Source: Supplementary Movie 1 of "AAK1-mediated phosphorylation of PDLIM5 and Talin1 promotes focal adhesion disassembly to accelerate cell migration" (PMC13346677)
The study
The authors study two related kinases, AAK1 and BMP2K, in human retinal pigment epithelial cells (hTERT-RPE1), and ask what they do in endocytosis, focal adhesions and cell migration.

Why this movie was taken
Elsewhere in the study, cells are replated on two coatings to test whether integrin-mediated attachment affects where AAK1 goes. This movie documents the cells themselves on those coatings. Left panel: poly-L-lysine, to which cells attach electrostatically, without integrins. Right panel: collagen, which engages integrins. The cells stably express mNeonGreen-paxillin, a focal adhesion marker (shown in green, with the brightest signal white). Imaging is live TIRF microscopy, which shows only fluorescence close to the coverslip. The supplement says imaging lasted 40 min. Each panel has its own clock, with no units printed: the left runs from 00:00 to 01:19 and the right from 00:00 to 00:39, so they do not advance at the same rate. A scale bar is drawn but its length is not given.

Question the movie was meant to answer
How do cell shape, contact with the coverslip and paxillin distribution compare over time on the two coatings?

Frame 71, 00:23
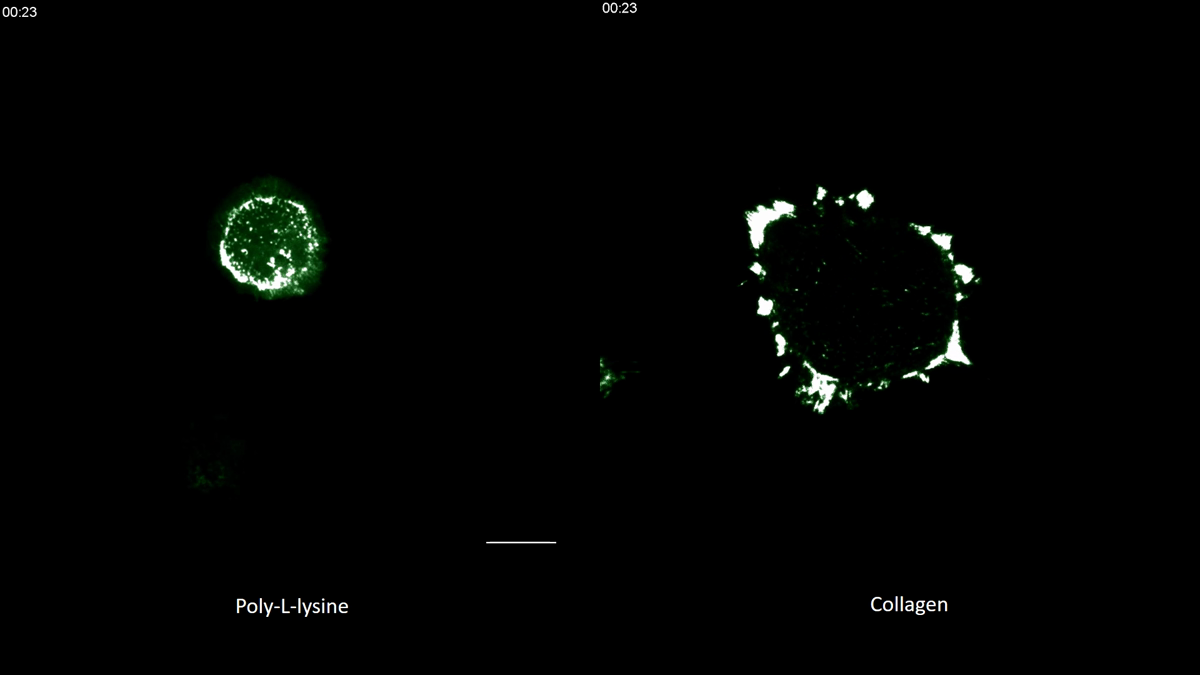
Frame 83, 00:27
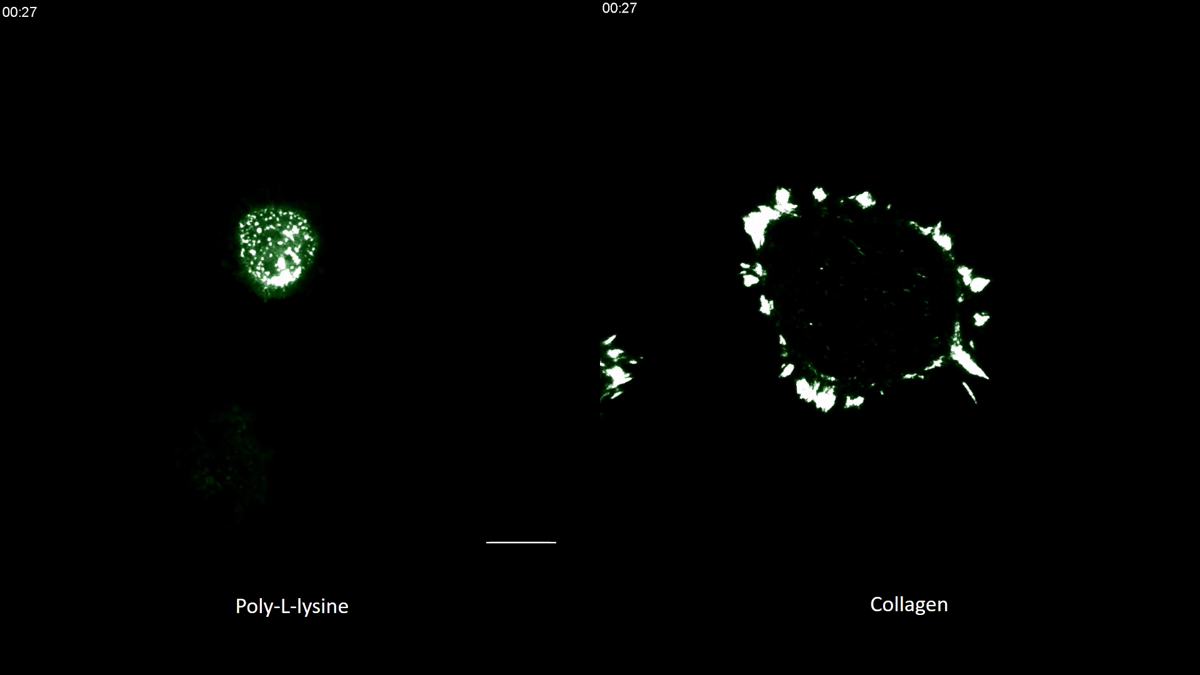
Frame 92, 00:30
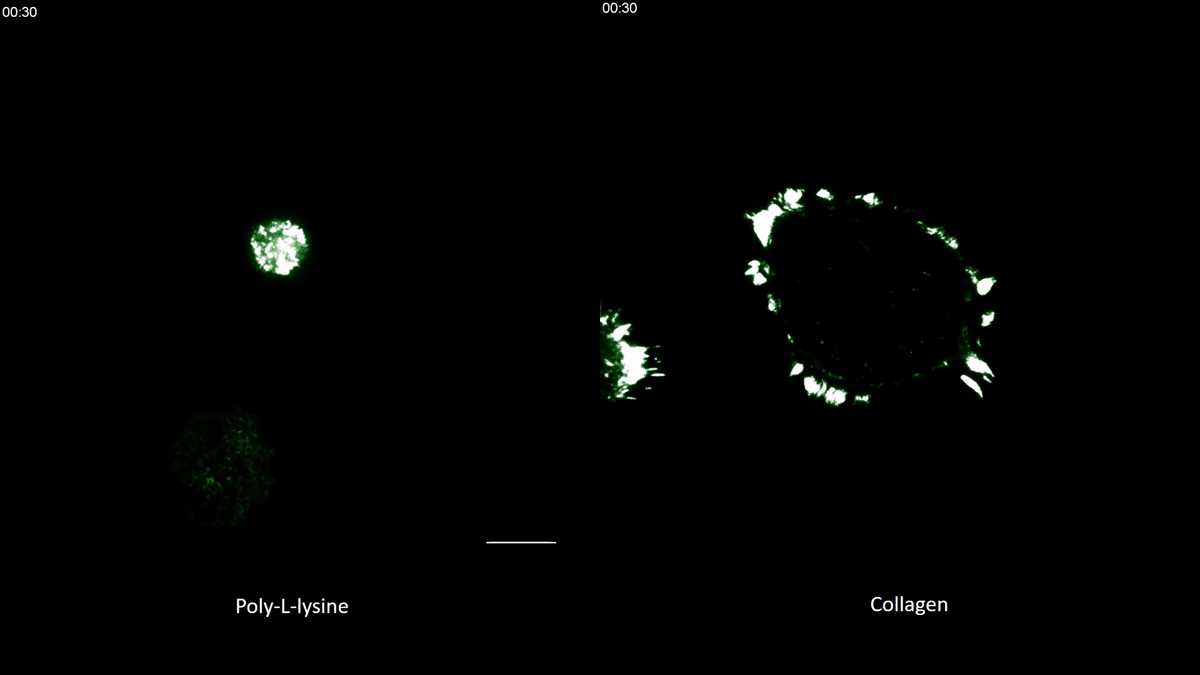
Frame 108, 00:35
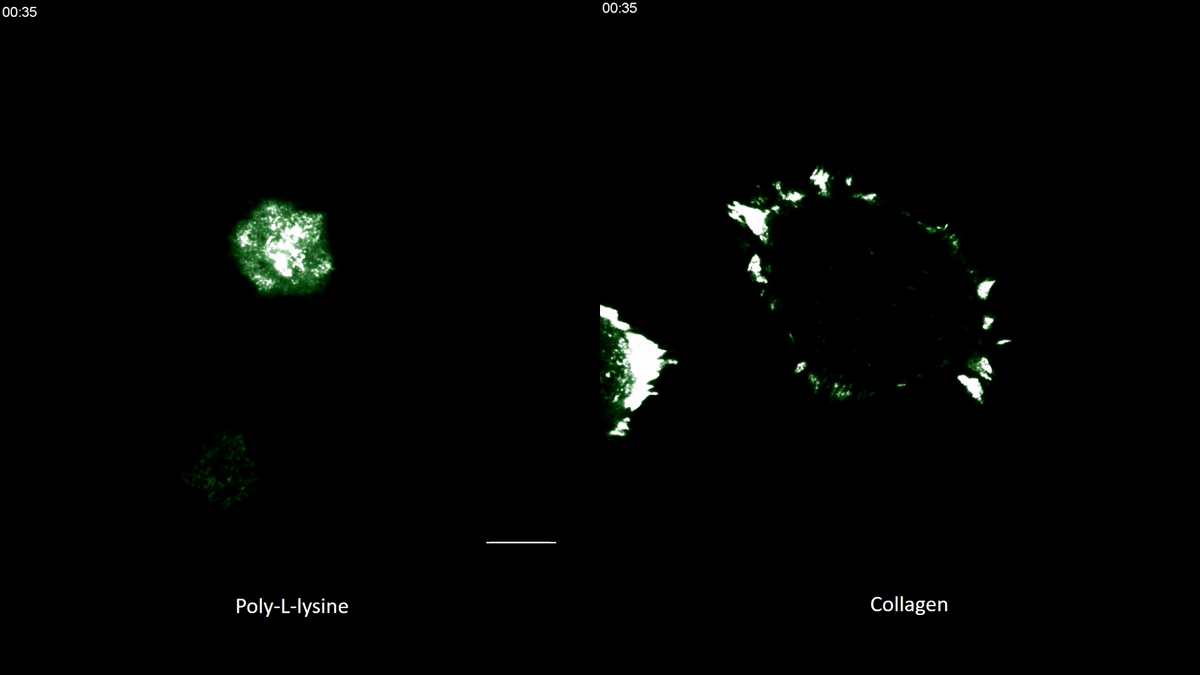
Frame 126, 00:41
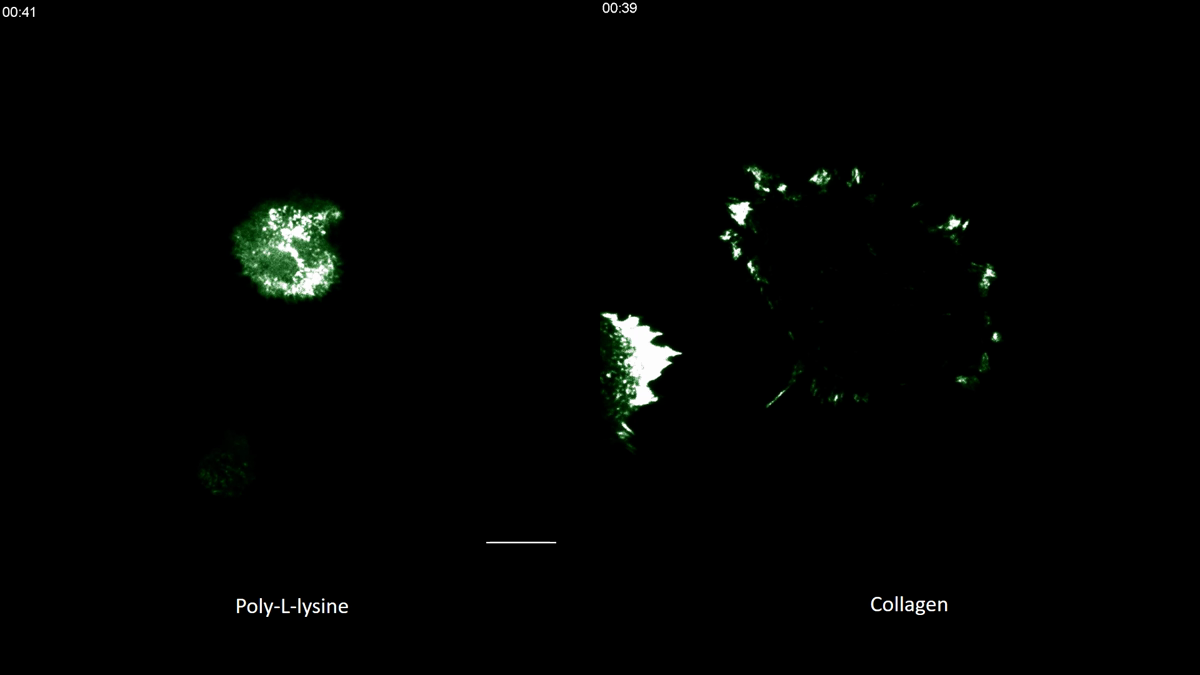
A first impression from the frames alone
Large adhesions dissolve in place, one edge after another, without retraction. Seen: dense patches on one edge thin from about 00:27 and are faint specks by 00:33–00:35. The edge facing the neighbour thins over a similar period. A large multi-streak cluster that formed around 00:22 dissolves between about 00:31 and 00:38. The outline does not clearly pull in. Established: rear adhesions commonly slide or are torn off during retraction, while in-place disassembly can involve microtubule targeting, FAK/Src, calpain or clathrin-mediated integrin uptake. Inference: the staged loss looks like regulated local disassembly, which fits a study of endocytic kinases, but no endocytic marker is shown here.

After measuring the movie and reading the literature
Spreading cell's footholds fade at different times
In the one cell that could be followed on collagen, 11 of 17 large adhesion patches lost over half their signal at staggered times, 8 almost without moving and 3 while sliding inward, which looks like ordinary adhesion turnover, though the cause was not tested.

What cannot be settled comes first. The movie has one paxillin channel with a clipped display and one main cell. It cannot show whether integrin left with paxillin, whether the membrane lifted, or whether AAK1, clathrin, microtubules or contractility took part.

What is seen is clear. On collagen the cell spreads into a disc ringed with paxillin patches. Of 17 patches present at clock 26, 11 lost more than half their peak signal by clock 36, at half-peak times from 29 to 36. Over the same period the lower-right streak more than doubled, the top-left patch held, and the neighbouring cell brightened. Field-wide bleaching or focus drift does not produce opposite trends, so the loss to clock 36 is local.

"In place" is right for most of it. Eight of the 11 lost patches moved 3 pixels or less radially. The other three, all on the bottom margin and best counted as one event, slid inward 5 to 11 pixels, and the edge there withdrew 17 pixels. This includes the large cluster that the first reader described as dissolving in place. Sliding is not a signature of loss either: the growing lower-right streak moved inward as far. The order "far edge, near edge, corner" is only rough.

The ending is confounded. After clock 36, 15 of 17 patches dim further. Mid-range pixels of the main cell keep about a third of their value by clock 38, against 71-82% in the neighbour, which also dims somewhat. Lift-off, a field-wide component and genuine loss all remain possible.

The best reading is ordinary turnover of early adhesions during spreading, with new ones forming further out. I put this at 75%; onset of polarity and any regulated trigger are inference. The bottom cluster's life of about 14 clock units, if minutes, is short against the paper's 35-min mean, but that mean excludes tracks under 15 min.

The source paper is about adhesion disassembly in these cells (Fig. 3f, 6b-c) and uses this movie only to contrast coatings; Fig. 5 and Supplementary Fig. 8 show the coatings only as stills. AAK1 loss does not alter integrin alpha2 uptake there, though BMP2K loss does. The nearest outside work shows peripheral adhesions sliding and fading under microtubule-driven contractility, which resembles only the bottom margin.

Verdict: a real event in one cell, mostly as described, ordinary in kind, cause untested.

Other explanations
1. Field-wide bleaching or focus: under 10% as cause of the staggered loss to clk 36, because right-low and the neighbour gain signal at the same time. For clk 36-39 it may contribute: the neighbour's mid-range pixels and inner box also fall, though less.
2. Membrane leaving the TIRF field: about 15% for single edges and about 30% for the cell-wide drop. For: interior signal falls steadily, 5.8 (clk 26) to 0.45 (clk 38). Against for single edges: specks remain at the margin and adjacent patches stay bright. Not testable without a membrane marker.
3. Uniform dimming made to look staged by saturation: about 10%. Against: opposite trends, and the upper-right area regains signal 15 to 60 between clk 32 and 37. The clipped display prevents full exclusion.
4. Local edge withdrawal carrying adhesions inward: shown for the bottom margin only (3 of 11 lost patches, one event); 8 of 11 speak against it as the general cause.
5. Clathrin-mediated uptake: about 10% as main driver, untestable here. AAK1 loss leaves integrin alpha2 uptake unchanged; BMP2K loss lowers it (Fig. 3a).

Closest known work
Nearest: PMC13346677 (source, opened): same cells, coating, marker; adhesions assemble and disassemble. Differs: averaged single adhesions, no map around the cell. Left as new: only the staggered order in one cell.
PMC11217342 (opened, part read): peripheral adhesions slide centripetally while fading over about 10 min after optogenetic KANK1 activation. Same: resembles the bottom cluster (3 of 11). Differs: HT1080, vinculin, induced; most patches here do not slide.
PMC3136503 (opened, passages): paxillin TIRF in 21 fibroblasts, assembly and disassembly rates and positions. Differs: NIH 3T3 on fibronectin.
PMC7463699 (opened, passages): spreading fibroblasts form a rear; introduction cites sliding then disassembly. Differs: phase imaging.
PMC3507925 (opened, passages): replated cells protrude and retract locally as they spread. Differs: edge areas, not adhesion loss.

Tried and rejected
My first draft stressed sliding against "in place"; counting all 17 patches reversed the emphasis. Stage drift as the cause of the bottom slide: rejected, since most other patches moved <=3 px. A shared translation plus contraction fit left 2.3 px residual, so the slide is local. Inner streak as fiducial failed (too faint after clk 27). First tracking script crashed. Outer radii of the right and right-low sectors after frame 86 are corrupted by wrapped pixels and unused. Rates not fitted (clipped display).

